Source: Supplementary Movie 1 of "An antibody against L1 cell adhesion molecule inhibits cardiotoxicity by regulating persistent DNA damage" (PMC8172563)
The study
The authors ask how radiation and the drug doxorubicin harm the heart, focusing on DNA damage in vascular endothelial cells and the adhesion molecule L1CAM. In one part they grow human iPSC-derived cardiomyocytes (iPSC-CMs) together with human umbilical vein endothelial cells (HUVECs) to see whether the state of the endothelial cells affects the cardiomyocytes.

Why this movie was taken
It is the non-irradiated condition of a set of three; the other two use 10 Gy-irradiated endothelial cells with control or L1CAM siRNA. It was filmed after 5 days of co-culture in a confocal dish. Single panel: grey appears to be transmitted light showing all cells; red is probably PKH26, the tracking dye the methods say was used to label the endothelial cells (colour not explained in the caption). The methods say beating was measured for 1 min, but frame interval, movie duration and scale are not given, and no clock or scale bar is visible in the frames supplied.

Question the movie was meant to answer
Do the cardiomyocytes contract in this co-culture and, if so, where, how often and how regularly?

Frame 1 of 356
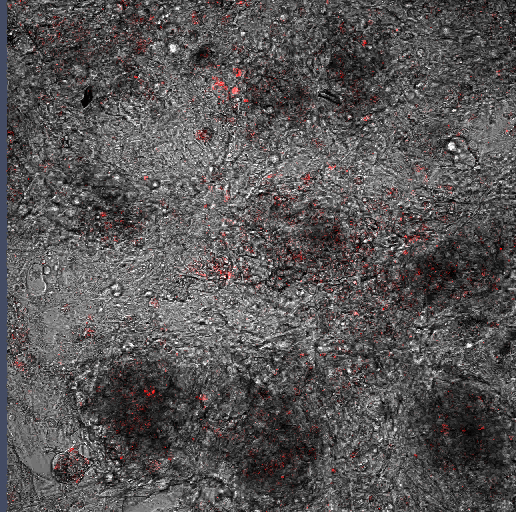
After five days together, the iPSC-derived cardiomyocytes and HUVECs have formed a nearly confluent, uneven tissue: dense mounds, thick enough to darken transmitted light, are joined by thinner, fibrous-looking sheets, with a few smooth, apparently cell-poor gaps near one edge. The mounds are probably cardiomyocyte-rich aggregates, although no cardiac marker confirms this. PKH26, a lipophilic membrane dye, probably marks the endothelial cells. Its signal is scattered as puncta through mounds and sheets, with a few brighter clusters, suggesting that HUVECs are intermingled with the cardiomyocytes; the puncta fit dye taken into endosomes, but some could be debris or dye passed to neighbours.

iPSC-derived cardiomyocytes typically beat without a stimulus. Spontaneous depolarisation opens L-type calcium channels, calcium entry triggers further release from the sarcoplasmic reticulum, and sarcomeres shorten until calcium is pumped away. Gap junctions can spread each action potential, so the connecting sheets might let separate mounds beat together. In other work, endothelial cells influence cardiomyocytes through nitric oxide, endothelin-1, neuregulin and direct contact.

Here the endothelium is unirradiated, so this culture sets the reference for rhythm and extent of beating. The tissue looks largely intact, but a single frame cannot show whether it is contracted, relaxed or quiescent; rhythmic displacement of mounds and puncta would reveal contraction.

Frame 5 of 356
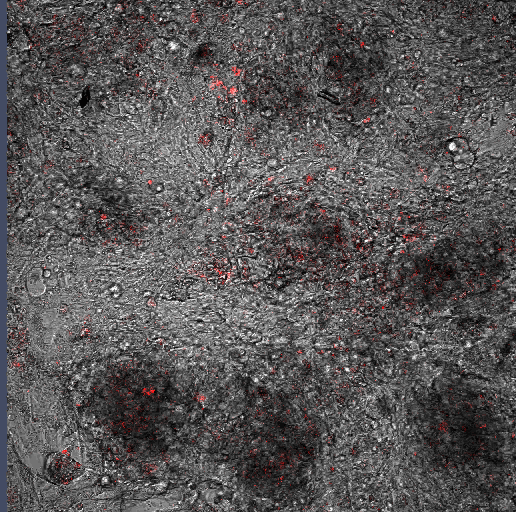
The culture is deforming mechanically, most simply because cardiomyocytes are relaxing from a contraction that was under way in the first frame. Neighbouring regions move differently: small bodies in the sheet at mid-left move down and to the right, toward the central tissue, the rounded, PKH26-bearing aggregate beside the lower-left gap moves outward by about a tenth of its width, the lower-left mound slides a little the same way, and the central mound barely shifts. Stage drift would carry everything together, and cell migration is too slow to produce so many local shifts in one step.

Much of the tissue in and around the mounds spreads while the strips around the central mound narrow again, which is what recoil would do after sarcomeres in the mound-rich regions had shortened and stretched the strips between them. The blister-like bodies near both side edges, pulled out of shape before, are rounder now, as expected if the pull has been released. The HUVECs are probably carried passively through cell junctions and matrix.

Two snapshots cannot prove which state is rest or show rhythm; repeated return to the same positions would establish beating.

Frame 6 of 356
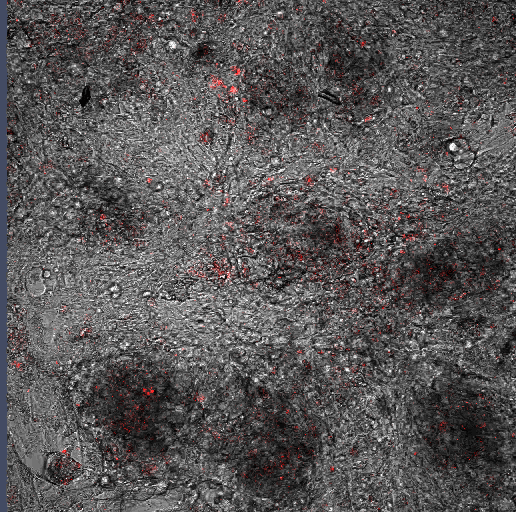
The tissue is finishing its recoil and settling into what looks like its resting shape. The upper sheets still shift slightly, by well under the size of a cell and not all in the same direction, and the small bodies in the mid-left sheet edge up and to the left, while the lower mounds and the aggregate beside the gap are already still. The rounded bodies near both side edges keep the outlines they had regained.

Local settling in different directions argues against stage drift and fits elastic tissue coming to rest after its cardiomyocytes have cleared calcium and their cross-bridges have let go. The upper tissue may seem to relax last only because a line-by-line scan recorded it first, at an earlier moment of the relaxation; a real regional difference is also possible.

The PKH26 clusters persist in place, which fits passive carriage of HUVECs. One contraction and recoil hints at cyclic beating, but neither rate nor regularity can be read yet.

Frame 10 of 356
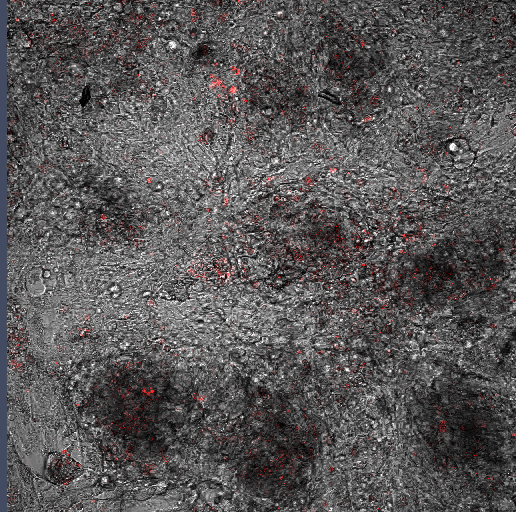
The tissue is at rest and shows no deformation over this interval: the mounds, the fibrous sheet between them and the brighter PKH26 clusters occupy the same positions as in frame 6, and the rounded bodies near both side edges keep the same outlines. Even the central sheet and the mound below it keep their landmarks in place; the faint puncta that come and go there look like detection noise rather than dye or cell movement. Several of these frames repeat one recorded image, so the stillness rests on two independent images rather than five.

The match fits cardiomyocytes relaxed between twitches, with calcium pumped back into the sarcoplasmic reticulum and the sheets returned elastically to their resting shape. A whole beat hidden between the two images is less likely, because the preceding relaxation was itself spread over successive images. The match also argues against steady drift or HUVEC migration, but it gives no rate or regularity.

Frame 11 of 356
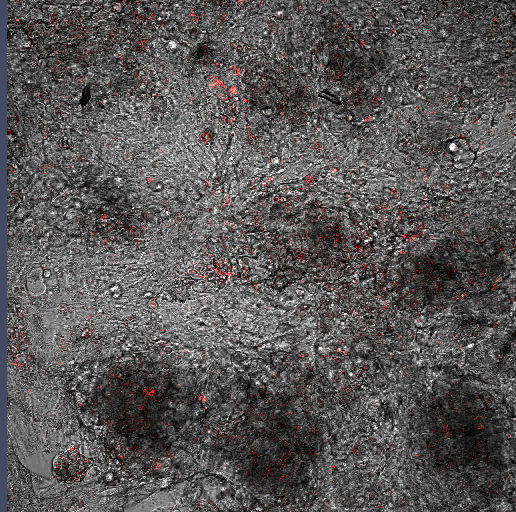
The cardiomyocytes start a twitch, and the lower half of the tissue leaves its resting shape in a single frame. The PKH26-bearing aggregate beside the lower-left gap, flatter and spread outward at rest, becomes round and is drawn into the tissue by roughly a tenth of its width. The lower-left mound and the tissue below it are pulled the same way, the sheet between the central and lower mounds is pulled down toward them, and the lower-right mound shifts slightly down. Motion converging on the mound-rich region is what sarcomere shortening there would produce. The lower PKH26 clusters move with the tissue, so HUVECs are probably carried passively; migration would be too gradual for this abrupt change.

The shape held in the preceding frames, frame 6 included, is therefore probably rest and the drawn-in state contraction.

The upper tissue has not moved at all, and the moved part begins along a straight horizontal boundary that ignores the anatomy. A line-by-line scan that had already passed the upper tissue when the beat began explains this better than a contraction confined to the lower half, so it says nothing yet about synchrony.

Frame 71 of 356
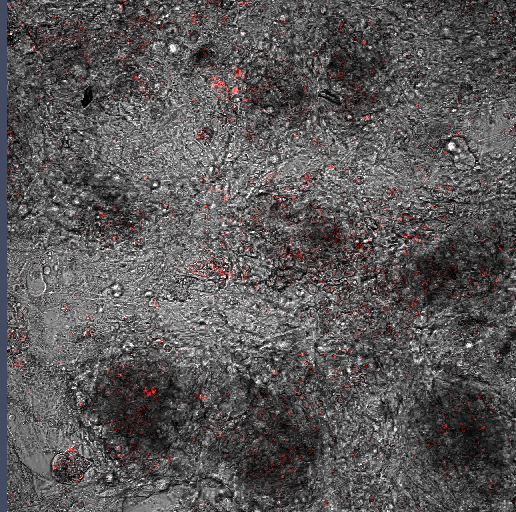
The culture is still beating, and this frame catches it contracted across the whole field. The aggregate beside the lower-left gap is again drawn in and rounded, as in frame 11, after sitting farther out for most of the time between. This recurrence fits cardiomyocyte contraction and elastic recoil, and counts against drift or a one-off rearrangement.

The outward position is the more common one, so it is rest; the drawn-in position is the pull of shortening sarcomeres. The upper tissue, unmoved in frame 11, is displaced now too, so it also contracts and is not silent. The body near the right edge is elongated because the tissue around it is being stretched, not because it has been remodelled.

The mounds shift slightly with each beat and return, as do the brighter PKH26 clusters, so repeated strain has neither visibly torn the sheets nor redistributed the HUVECs.

Contractions begin near frames 11, 23, 33, 48, 60 and 68, so a cycle takes roughly eleven to thirteen frames. Without a clock this gives no rate, but the rhythm already looks fairly regular.

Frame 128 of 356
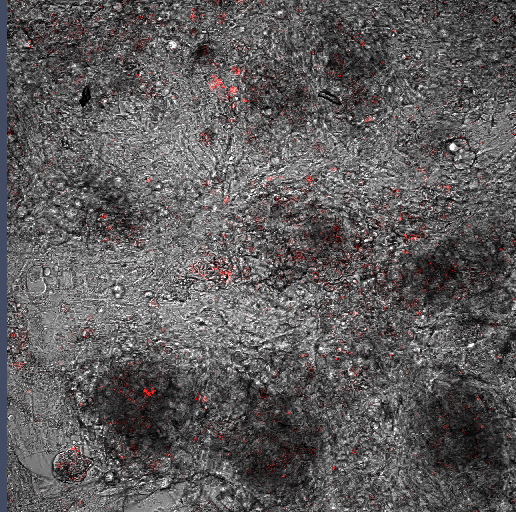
The cardiomyocytes are starting another contraction, five beats after the one at frame 71, and the resting architecture they return to is essentially unchanged. The mounds, connecting sheets and brighter PKH26 clusters come back to the same places, so repeated strain has neither visibly torn the tissue nor redistributed the HUVECs.

In the latest cycle, the aggregate beside the lower-left gap is drawn in at frame 116, back outward by frame 118, at rest for about ten frames, and drawn in and round again now. It spends only about a quarter of the cycle drawn in, so outward remains the resting position. The lower-left mound is pulled inward with it by a smaller amount. The body near the right edge is round again because the upper tissue was scanned just before the beat began.

The steady recurrence every eleven to twelve frames suggests continued rhythmic activity, probably from repeated calcium release and reuptake. Beats faster than the scan are unlikely to be hidden here: each contraction is followed by whole images with every part of the tissue at rest.

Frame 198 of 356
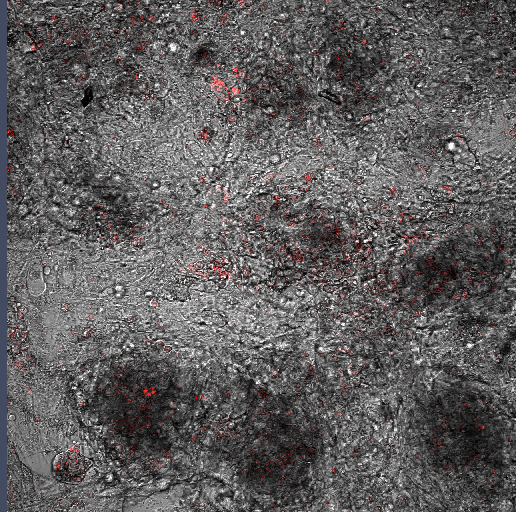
The cardiomyocytes are contracted across the whole field in this frame, six beats after the one beginning at frame 128, and the architecture they strain is essentially unchanged: mounds, connecting sheets and brighter PKH26 clusters return to their places between beats, so there is no visible tearing or lasting redistribution of HUVECs.

In the latest cycle, the aggregate beside the lower-left gap has rested outward since about frame 188 and is now drawn in and rounder. Shortening takes about one frame and recoil about two, the asymmetry expected when rapid calcium release starts a twitch and slower calcium removal and elastic recoil end it.

The upper tissue is strained too. The sheet beside the upper-left mound is pulled up toward it, the upper PKH26 clusters shift slightly the same way, and the distorted body near the right edge is pulled outward, away from them; the bright cluster in the lower-left mound moves only slightly. Opposed pulls argue against stage drift and show that the tissue between these regions is being stretched, with shortening in mound-rich areas on either side. Upper and lower tissue are displaced together here, which favours a shared beat.

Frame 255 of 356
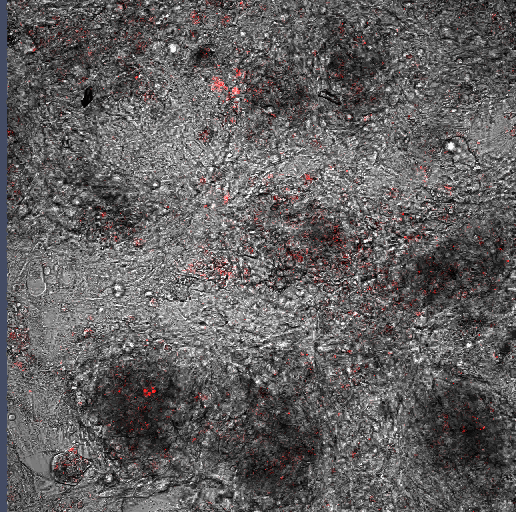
The cardiomyocytes are contracting again, five beats after frame 198, and between beats the tissue still returns to the same configuration. The dense mounds, the sheets between them and the brighter PKH26 clusters regain their places, so repeated strain has not visibly torn the culture or redistributed the HUVECs.

The aggregate beside the lower-left gap rests outward from about frame 245 to 250, begins to be drawn in at frame 251, and is fully drawn in and round now. The sheet below the central mound is pulled toward the lower mounds in this frame, while the central mound itself barely shifts. The order is again fast inward, then slower outward, so inward is sarcomere shortening and outward is relaxation as calcium is cleared.

The aggregate seems to move one image before the sheet and the upper tissue, but it lies where each line-by-line scan ends, so it was simply recorded after the beat began. The lower tissue is already starting to recoil here while the upper tissue, scanned earlier, is still fully displaced. Both fit one beat shared across the field.

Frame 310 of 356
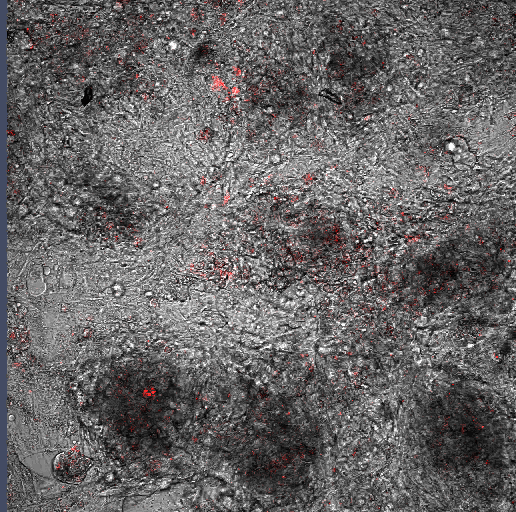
The cardiomyocytes are still beating late in the movie, with no visible tearing of the sheets or lasting redistribution of the PKH26 clusters. In the latest cycle, the aggregate beside the lower-left gap is drawn in at frames 298 to 299, springs outward and flattens by frame 300, rests there for about ten frames, and is drawn in and rounder again now. Inward is the pull of shortening sarcomeres and outward the elastic recoil, as in earlier beats.

The sheet above the lower mounds keeps the same timing: with the recoil it moves up and to the left, and with the new beat it is pulled down and to the right, toward the mounds. These separated regions therefore share a rhythm, either through electrical coupling or because one passively pulls the other. The uppermost tissue is only partly displaced because it was scanned at the very start of this beat.

Five beats since frame 255 have come every eleven to twelve frames, so the rhythm shows no slowing. If the whole movie covers the one-minute recording, that would be a little over 30 beats per minute, but the duration is unconfirmed.

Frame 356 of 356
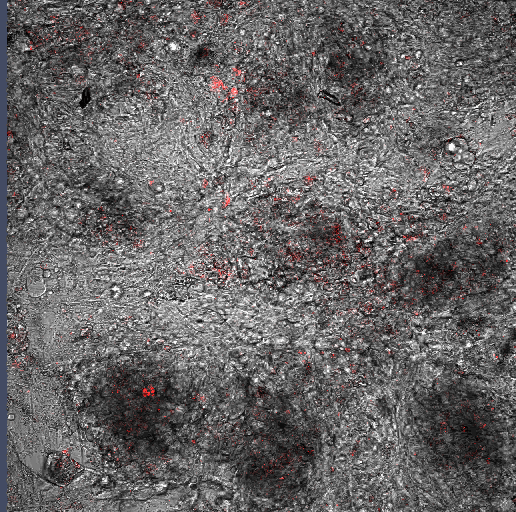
The cardiomyocytes complete one more beat at the very end: the whole tissue is contracted in frame 355 and is already relaxing in this last frame. The sheet between the central and lower mounds and the aggregate beside the lower-left gap are back in their resting positions, while the upper tissue is still settling, probably because it was scanned earlier in the recoil.

The previous beat began near frame 343, so the last two onsets are about eleven frames apart, the same as earlier cycles. The sheet and the aggregate change state together in both, which supports a shared rhythm. The aggregate's flattened outward position when the sheet has recovered is simply rest for both.

The resting positions of the mounds and main PKH26 clusters are the same as at the start, so HUVECs probably rode passively and several hundred frames of strain left no visible remodelling. The unirradiated co-culture therefore contracts in about 32 beats, counting the one in progress at frame 1, spaced evenly and shared across the field. Its rate per minute remains unresolved without a clock.

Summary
Cardiomyocytes in this five-day co-culture contract spontaneously and pull on a continuous tissue of dense mounds and thinner sheets. PKH26-labelled HUVECs are probably carried passively. Contraction probably follows cyclic calcium release and reuptake, though neither calcium nor voltage was imaged.

The tissue alternates between a long resting state, about two thirds of each cycle, and a brief contraction. At rest the lower-left aggregate lies outward and flattened (frames 6, 10); in contraction it is drawn in and rounded (frames 1, 71, 198, 255). Frames 11, 128 and 310 catch a beat beginning partway through the line-by-line scan, and frame 356 catches the end of a relaxation. Displacement rises within about one frame, stays above half for about two and a half, and is gone by about four, so shortening is faster than recoil.

About 32 beats recur from frame 1 to 356 without slowing. Mounds, sheets and main PKH26 clusters return to the same resting positions, so no tearing or lasting HUVEC redistribution is visible. Times remain frame numbers.

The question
The movie answers most of it. The cardiomyocytes do contract, and nearly the whole field is displaced. Mound-rich regions, especially around the upper-left mound, the upper mounds and the lower mounds, shrink in area by a few per cent, while strips around the central mound, toward the right edge and beside the lower-left gap stretch by a similar amount. Active shortening is therefore most likely in the mound-rich regions; the central mound itself barely strains.

Beats recur every 11.3 frames on average, with a range of 10.4 to 12.8 and a spread of about 4%, so the rhythm is regular with no missed beats. If the movie spans the one-minute recording, that is about 32 beats per minute, but duration is unconfirmed. Each recorded image is held for one to four frames, about 150 images in all, and about four in ten show the whole field at rest, which makes hidden faster beats unlikely. The two irradiated co-cultures, if filmed at the same rate, also beat steadily, control siRNA slower (about every 12 frames) and L1CAM siRNA faster (about every 10). With one field each, this cannot show an effect of endothelial state.

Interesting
1. Contraction and stretch are spatially separate, and the pattern repeats between beats. Stretched strips may hold weak or few cardiomyocytes, or relaxed ones pulled by stronger neighbours. Elsewhere, cardiomyocytes co-cultured with pre-epicardial cells gather into dense aggregates that form a connected beating syncytium (PMC8370973). Confidence in the pattern is high, in its cause low. Troponin staining of the same field, or traction-force imaging, would distinguish them.

2. Once scan timing is allowed for, most regions start each beat within about a quarter of a frame of one another. The stepped episodes near frames 95, 151, 207 and 332 and the apparent leads and lags of the lower-left aggregate are then explained by where the scan was when the beat began. In other iPSC-CM sheets excitation also spreads across the sheet and gives near-synchronous contraction (PMC7511828). Confidence in shared beating is high, in electrical coupling as its cause moderate, since conduction delay is below this resolution. Optical mapping with gap-junction block or local myosin inhibition could separate coupling from passive pulling.

3. PKH26 forms scattered puncta and clusters without an evident vessel-like network. HUVECs may be dispersed among cardiomyocytes, or the dye may sit in debris, in dye particles, which PKH26 can form and cells can take up (PMC12087298), or in neighbours that received it. Confidence in the pattern is high, in its cause low. VE-cadherin and troponin staining, or genetically labelled HUVECs, would show which cells carry it.

